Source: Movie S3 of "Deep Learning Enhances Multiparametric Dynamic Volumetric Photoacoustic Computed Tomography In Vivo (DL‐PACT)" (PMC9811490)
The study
The authors image living rats with a hemispherical array of 1024 ultrasound elements that detects sound waves produced when tissue absorbs laser pulses. They test a 3D neural network, trained on 900 nm rat images, that takes images made from only 256 clustered elements and tries to predict the 1024-element image.

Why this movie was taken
It is part of the dynamic contrast imaging. The kidney region of an anaesthetised Sprague Dawley rat was imaged at 5 volumes per second, before and after intravenous indocyanine green (ICG; 0.15 mL, 1 mg/mL), an absorbing dye; wavelength 800 nm. Panels are maximum amplitude projections: left, full view (1024 elements, the reference); middle, cluster view (256 elements, extracted from the same data); right, network prediction from the cluster view. Colour is normalised photoacoustic amplitude, blue low to yellow high. Printed clock in seconds, starting at -15.0 s; zero is presumably the injection. No scale bar; the system's field of view is 12.8 mm per side.

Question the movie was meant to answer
Does the signal in the kidney region change over time around dye injection, where and when, and how do the three panels compare?

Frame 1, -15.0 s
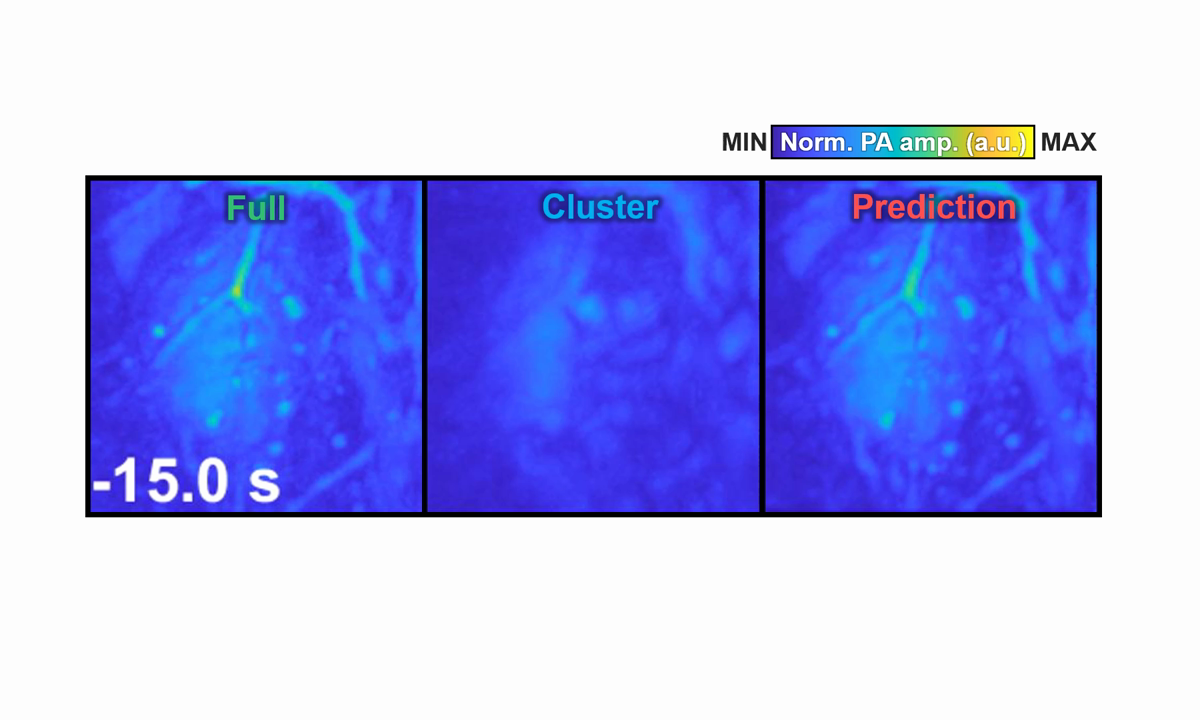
Before any dye arrives, this rat's kidney region is visible through its own blood: haemoglobin in red cells absorbs the 800 nm pulses, heats slightly, and emits sound. Near this wavelength oxy- and deoxyhaemoglobin absorb almost equally, so baseline signal mainly tracks the amount of blood, along with how much light reaches it, rather than oxygenation.

In the full view, a vessel forks just above a diffuse, moderately absorbing patch, while a second large vessel runs beside it. The patch is probably blood-rich kidney parenchyma, and the scattered spots could be vessels seen end-on, but a depth projection cannot separate kidney from overlying skin and muscle vessels.

The kidneys normally receive about a fifth of cardiac output, so an intravenous dye should reach them within seconds. ICG binds plasma proteins, is largely kept out of the glomerular filtrate, and is cleared by the liver into bile. A rise here would therefore report dye-laden plasma perfusing the tissue, not urine formation.

The cluster view keeps the patch and parts of the larger vessels, but blurs or loses the fork and most small spots. The prediction recovers most of them, though the fork is weaker than in the reference. One frame cannot yet show whether it will follow changing blood absorption.

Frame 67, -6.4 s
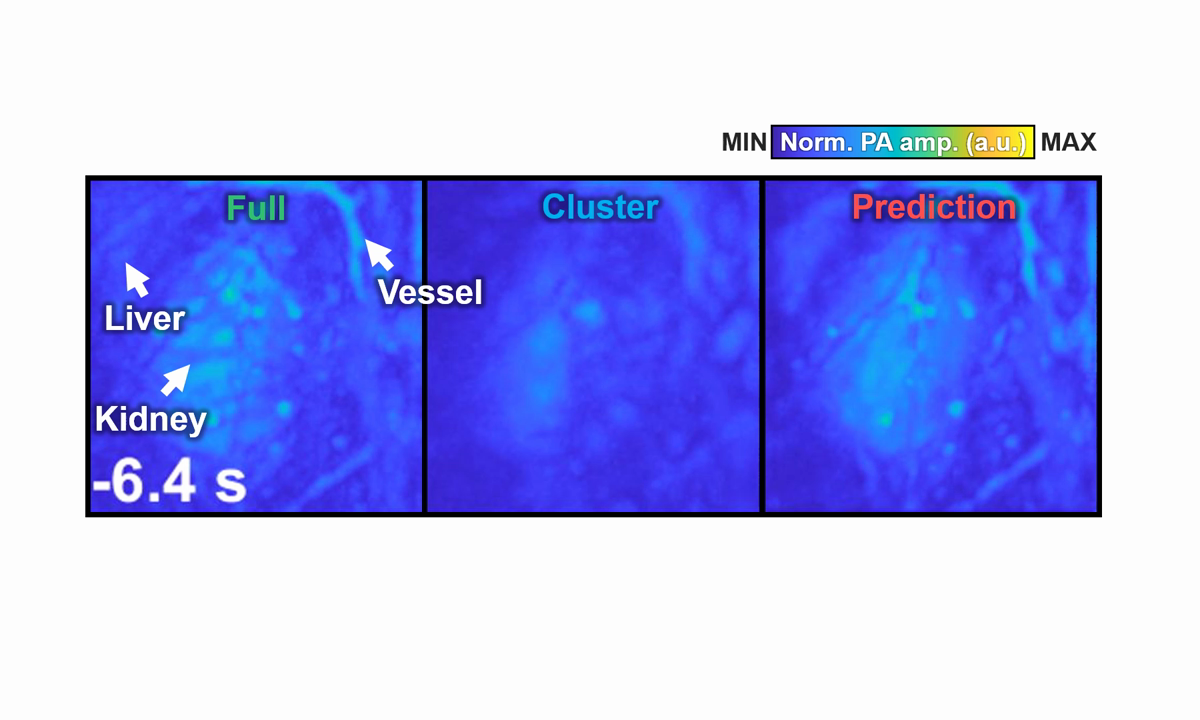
The kidney and its neighbours are probably moving with each breath, since the dye should not have arrived before zero. The authors' labels now support the earlier reading of the patch as kidney, and place liver beside it.

The disturbance at -6.4 s, when the fork's stem almost vanishes, the liver dims and short transverse bands cross the kidney, is not the first. The fork also fades at about -13.0 s and is nearly lost at -10.4 s, and bands cross the kidney at -13.2 and -9.2 s, each time with recovery in between. Most of these events fall roughly 1.0 to 1.6 s apart, a plausible breathing interval for an anaesthetised rat; in other work one isoflurane-anaesthetised rat took a breath about every 0.9 s [PMC11979124]. The labelled large vessel stays in place throughout. Blood could hardly drain from one vessel this abruptly and repeatedly while its neighbour is spared. More likely the diaphragm pushes the abdominal organs, changing the fork's position or sharpness, while the large vessel lies in steadier body-wall tissue. The bands could be intrarenal vessels or motion artefact.

The cluster view retains a blurred kidney. The prediction also loses most of the fork, but draws a smoother kidney without the same bands, so it matches this transient only partly.

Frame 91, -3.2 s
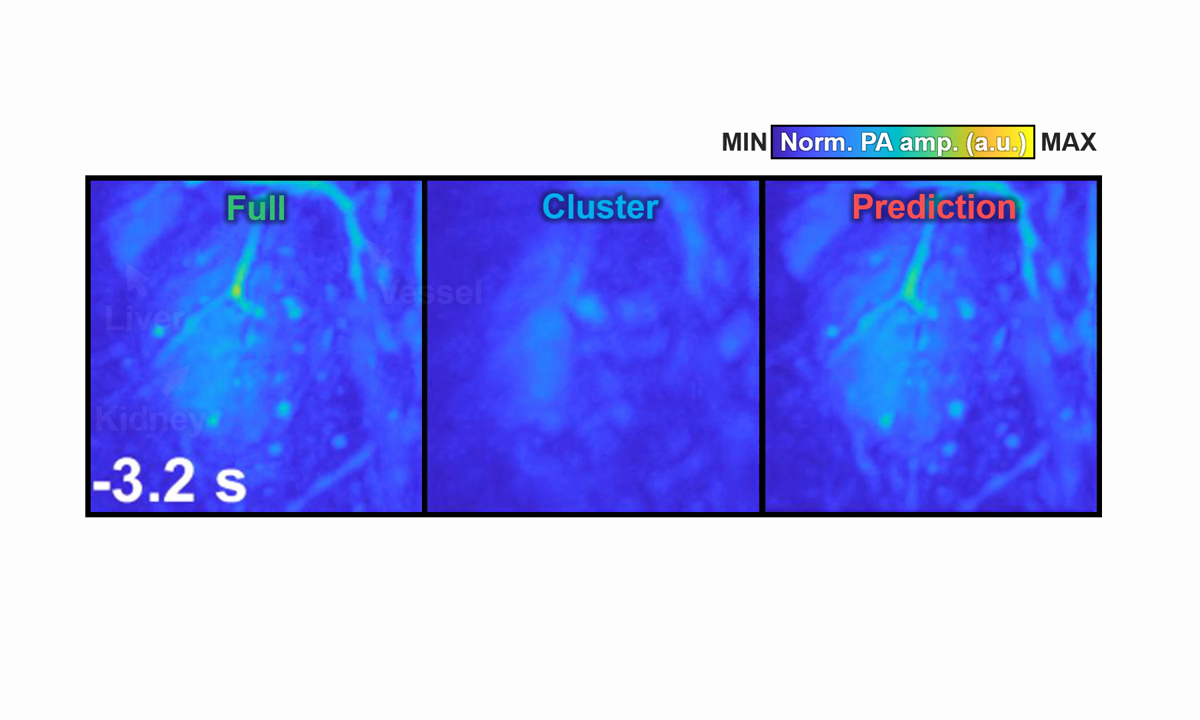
The organs have returned to their resting position and the kidney is still at its pre-dye baseline, as expected before zero. The forked vessel is strong again by -6.2 s, only 0.2 s after it had almost vanished, and the liver signal recovers with it, while the kidney loses its strong transverse bands. So quick and complete a reversal supports breathing motion over a real loss of blood, and suggests that the bands came mostly from motion.

Milder disturbances follow at the same rhythm: the fork softens at -5.4 s, and at -3.8 s faint banding returns to the kidney as the liver dims. Both pass by the next views. Probably these are successive breaths, each caught at a different point of the movement because the volumes are 0.2 s apart. A dye response would therefore have to outlast such brief swings and show in the resting position between breaths.

The prediction restores the fork, liver and small vessels, with a less intense fork junction than the reference. The cluster view regains only a faint stem above its blurred kidney.

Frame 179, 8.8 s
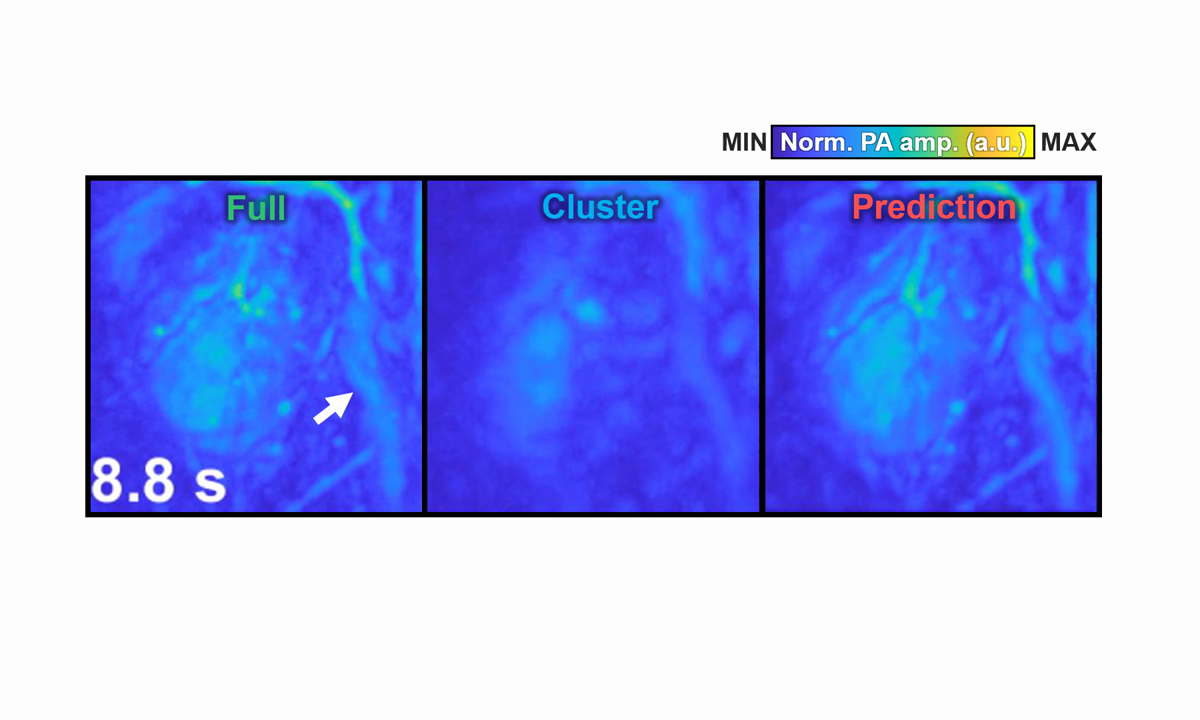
The injected ICG has probably reached the large vessel beside the kidney, and it arrives in two pulses. The vessel's lower course is at baseline at 4.0 s and by 4.4 s is a broad, continuous band, a sharp front. It then weakens and is back at its pre-dye contrast by 6.2 to 6.6 s, before refilling by 7.0 s and staying filled to 8.6 s. The gap includes 6.4 s, when the fork is strong and the organs are at rest, so breathing does not explain it. Two pushes of the syringe, or dye followed by flush, could; so could uneven venous flow. Such an early, sharp and interrupted filling suits a vein carrying the bolus toward the heart, perhaps the vena cava, but an artery is not excluded.

The kidney lags. It is only marginally above baseline from 6.4 to 8.2 s, then clearly rises and becomes sharply rounded at 8.8 s, as expected if dye reaches it through the arteries after passing heart and lungs. The stem is fading in a breath at that moment, so the rise must persist to count as perfusion. The fork and upper neighbouring vessel also begin to brighten from about 7 s, as if dye is entering the wider circulation.

The prediction follows both pulses. The cluster view shows them faintly and the kidney as a blur, so its data do carry the dye response.

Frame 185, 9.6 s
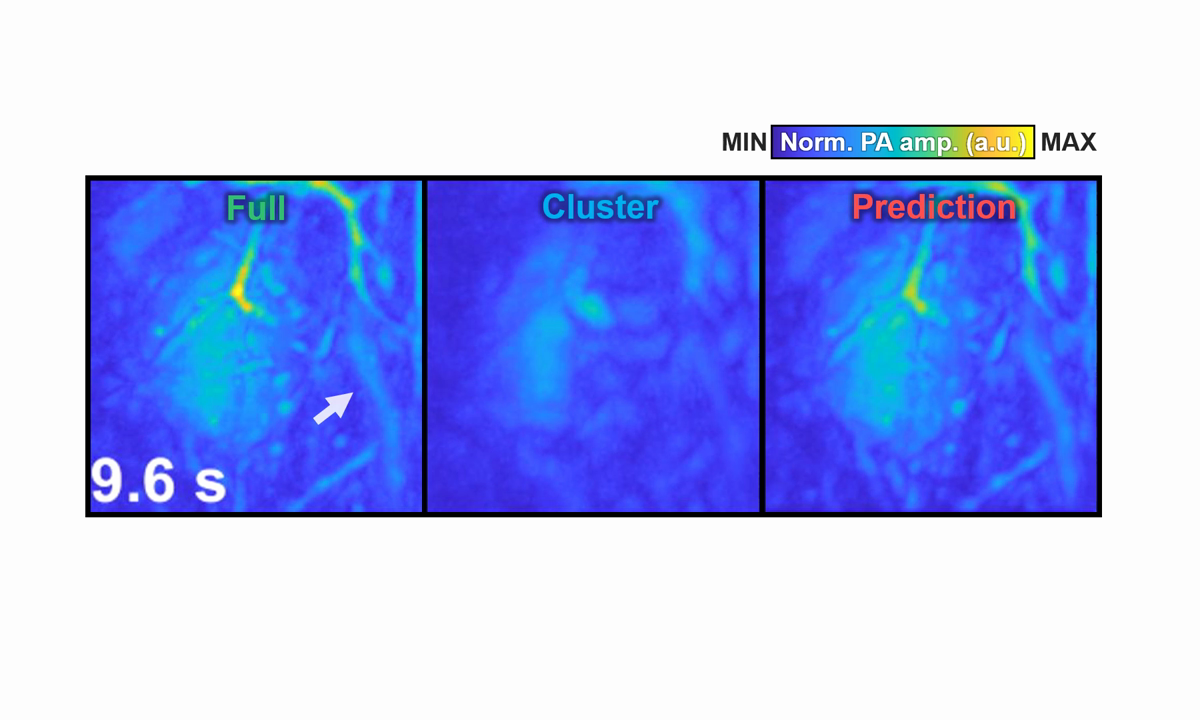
Dye-laden plasma is probably filling the kidney's vascular bed as the second pulse begins to leave the large vessel. The kidney's rise at 8.8 s now looks less like a breathing effect: the fork is back by 9.0 s and strong by 9.4 s, yet the kidney does not return to baseline but strengthens through 9.6 s, most clearly in its centre, to about a fifth above its pre-dye level on the display scale. Fine transverse lines within it could be intrarenal vessels or residual motion.

Meanwhile the large vessel's lower course becomes narrower and weaker, though still visible. Falling there while the kidney rises would fit a vein carrying dye to the heart, followed by arterial delivery to the kidney. The kidney's main rise comes about 2 s after this pulse entered the vessel, but the earlier pulse may contribute too, so 2 s is not a clean transit time. The fork and upper neighbouring vessel rise above anything seen in the pre-dye breaths, so arriving dye, not only recovery from the breath, is brightening them.

The prediction follows the kidney's rise and the vessel's decline, with a weaker fork junction. The cluster view's blurred kidney rises too, so the change is in its data.

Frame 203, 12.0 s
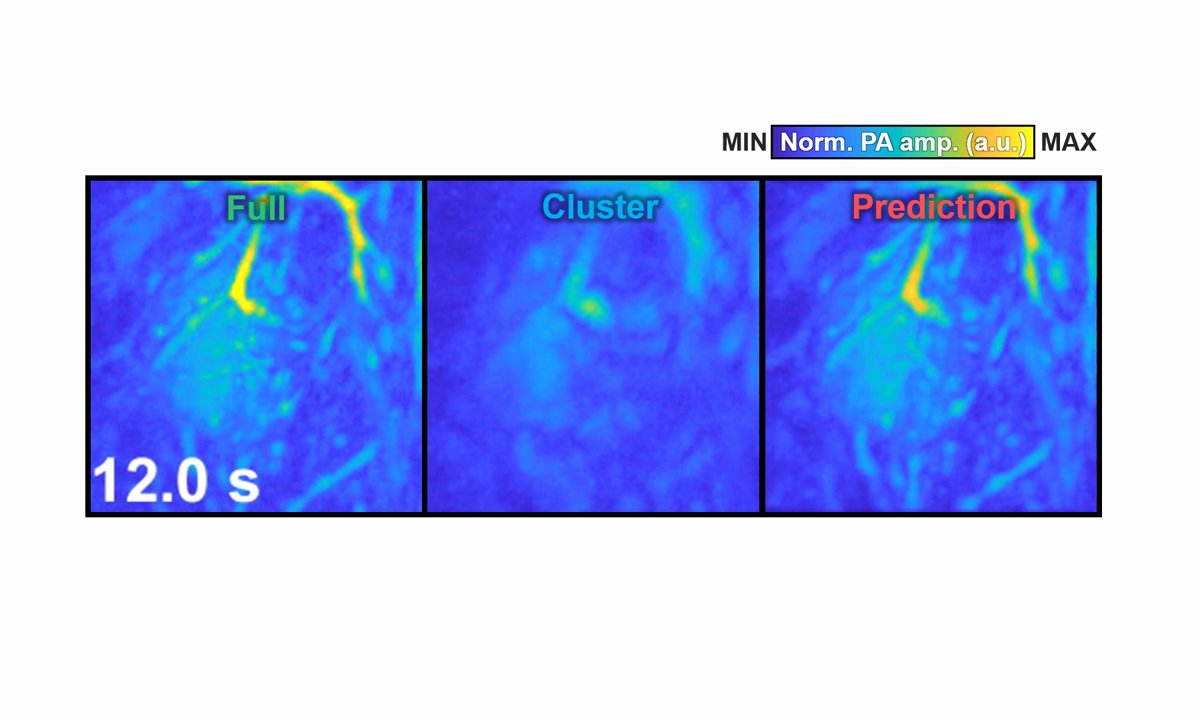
The ICG bolus has probably cleared the large vessel and is spreading into tissue generally, while the kidney holds most of the dye signal it gained. The vessel's lower course falls close to its pre-dye contrast with neighbouring tissue by about 10.6 s. The oblique vessel below it brightens meanwhile, so a general drop in light or sensitivity does not explain the loss. This strengthens the washout reading, though the vessel's type remains unproven.

The kidney peaks between about 10 and 10.6 s, roughly a quarter above its pre-dye level, and by 12.0 s has given up only a small part of that rise. A first pass through renal capillaries followed by recirculating dye would look like this, but the tissue beside the kidney is also brightening, so skin and muscle over it may hold up the projected signal. Bright bands at 9.8 and 11.0 s are breaths and reverse at once.

The fork, upper neighbouring vessel and oblique vessel climb steadily throughout. They lag the large vessel by several seconds, which fits dye reaching them after mixing in the heart and lungs; the sustained rise in the resting position makes breathing an unlikely cause.

The prediction follows these opposite trends, with a somewhat weaker fork, but smooths the bands. The cluster view shows the upper vessel rising as a blur.

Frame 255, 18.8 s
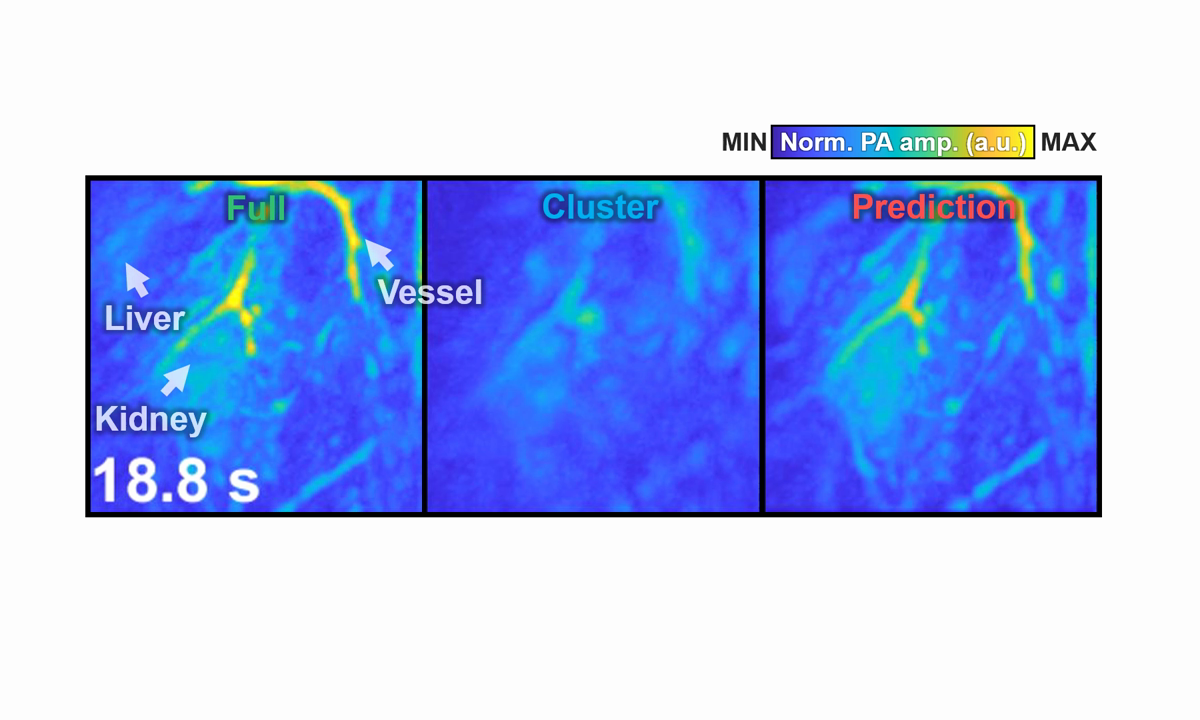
The kidney has probably moved past the dye's first pass, and its blood now carries a diluted, recirculating mixture of ICG. Its signal stays moderate and well above the pre-dye level, the large vessel's lower course does not refill, and the upper and oblique vessels reach a high level and stay there. Tissue around the kidney has brightened too, as expected once dye-laden blood perfuses skin and muscle.

Two lasting movements change the scene. At about 14 s the fork and the upper neighbouring vessel shift sideways together, by roughly 0.15 mm if each panel spans the 12.8 mm field, so the body or its wall probably moved slightly. From 17.4 to 18.4 s the fork moves back and a little beyond while the upper vessel stays put, so this second shift belongs to the deeper organs. The fork's branch along the kidney's upper edge, and a short branch on the other side, become clear around these shifts; their appearance may owe as much to position as to mixed dye. The brief weakening of the stem at 18.8 s is another breath.

The liver also brightens in this interval, but part of that comes with the shifts and with the general tissue rise, so uptake cannot be separated yet.

The prediction follows the shifts and new branches, but at 18.8 s draws a smoother, more even kidney than the reference. The cluster view keeps only a faint fork and kidney.

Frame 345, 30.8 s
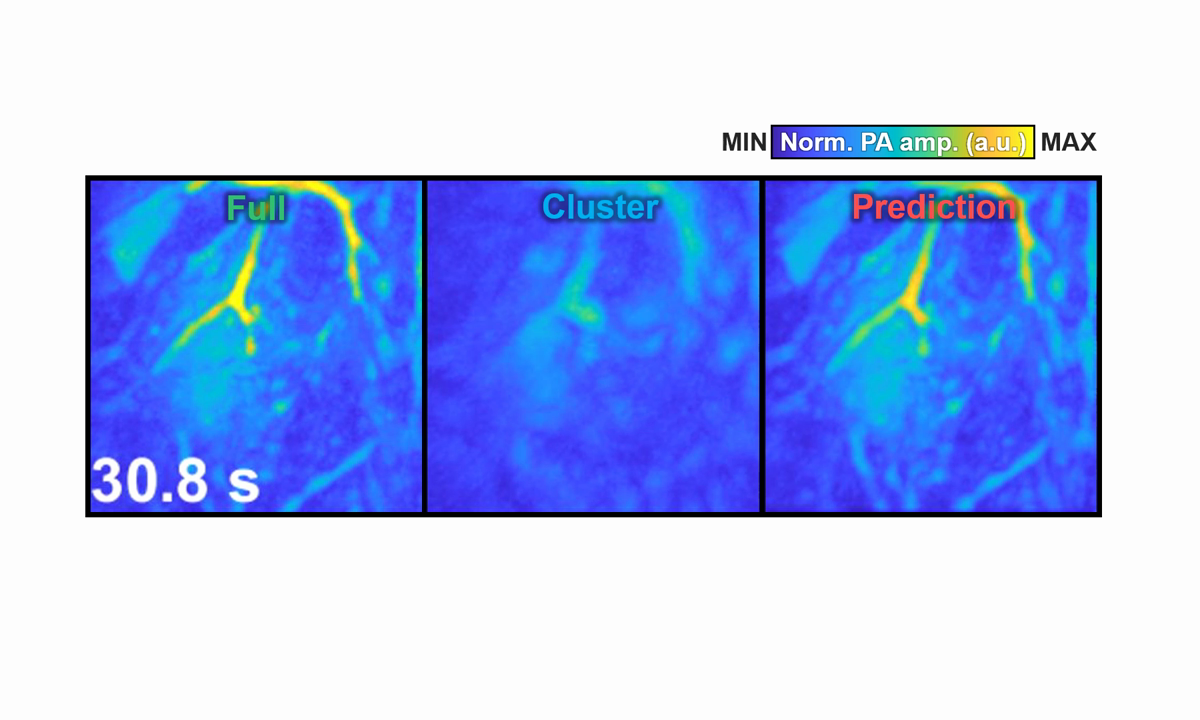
The liver is probably now taking ICG out of the blood. Its lobe brightens steadily from 19 s to 30.8 s and becomes a well-defined wedge, its brightest part rising from roughly 40% to 50% of the display range. The kidney stays level, the oblique vessel falls slightly if anything, and the large vessel's lower course does not refill. The organs hold one resting position between breaths over these 12 s, so neither a shift nor a general rise in blood dye explains the liver's gain. Breaths interrupt it only briefly: at 22.2 s the fork almost disappears, as it did before injection, and it fades again at 26.8 s, yet the liver returns to its rising level each time.

In other work, hepatocytes take up plasma-bound ICG through membrane transporters and excrete it into bile [PMC8646094]. Dye reaching the liver late through the portal vein, after crossing the gut, could also contribute, and amplitude alone cannot separate dye in sinusoids from dye in cells. The kidney, which hardly extracts ICG, shows no comparable build-up.

The prediction reproduces the liver's rise at a lower level. In the cluster view the lobe is barely discernible but does brighten slightly.

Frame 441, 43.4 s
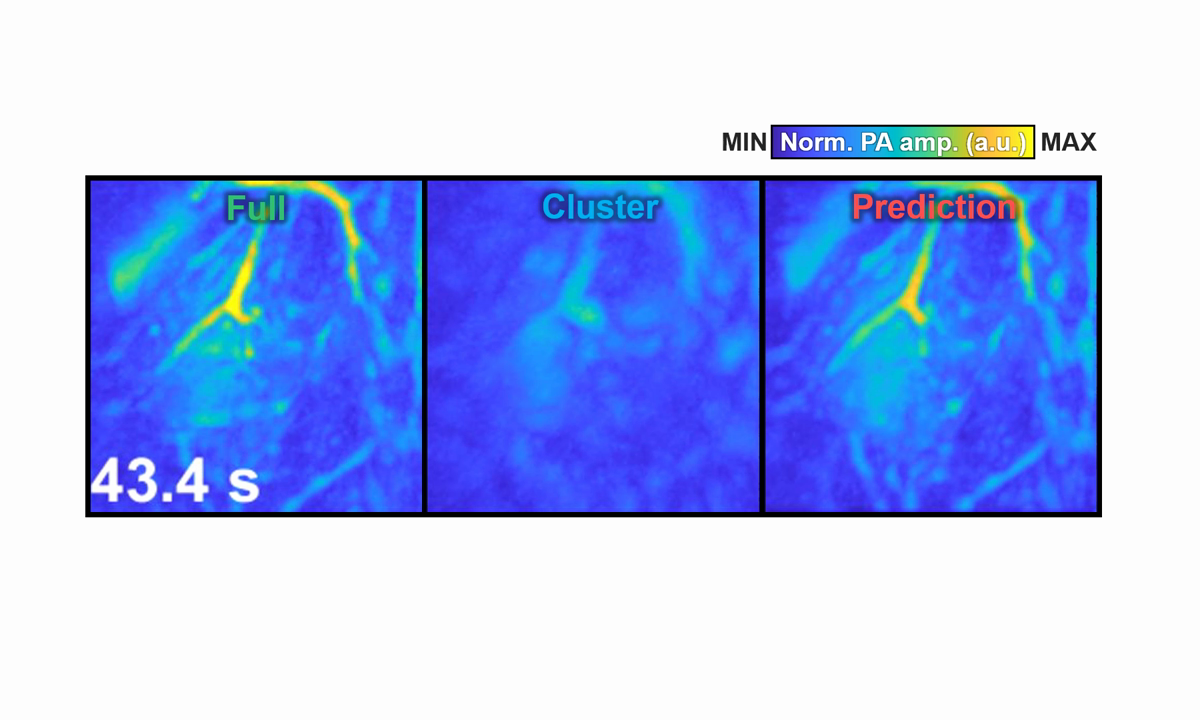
The system has probably entered a slower phase, with the liver holding what it gained while dye leaves the circulating blood. From 30.8 to about 43 s the liver lobe stays at its raised level, perhaps edging up, and the kidney remains moderate. The upper neighbouring vessel, no longer at the top of the display range, begins to fall, and the oblique vessel falls with it. If the liver's signal were only dye-laden blood in its sinusoids, it should fall too, so a hepatocyte share becomes more likely. In other work ICG's circulating half-life is a few minutes [PMC6526294, in humans], so a modest fall is what one would expect here.

The large vessel's lower course does not refill as a band, although patches near it have become slightly brighter.

Breathing accounts for the abrupt changes. The fork fades at 36.2 and 37.4 s and recovers each time, and softens at 35.0 s. At 43.4 s the liver narrows and brightens along its length while transverse bands cross the kidney, so I would not count this as new uptake or renal filling.

The prediction holds the plateau, but at 43.4 s it draws a fainter liver and a smooth kidney without bands. The cluster view shows neither change clearly, so that detail is probably missing from its data.

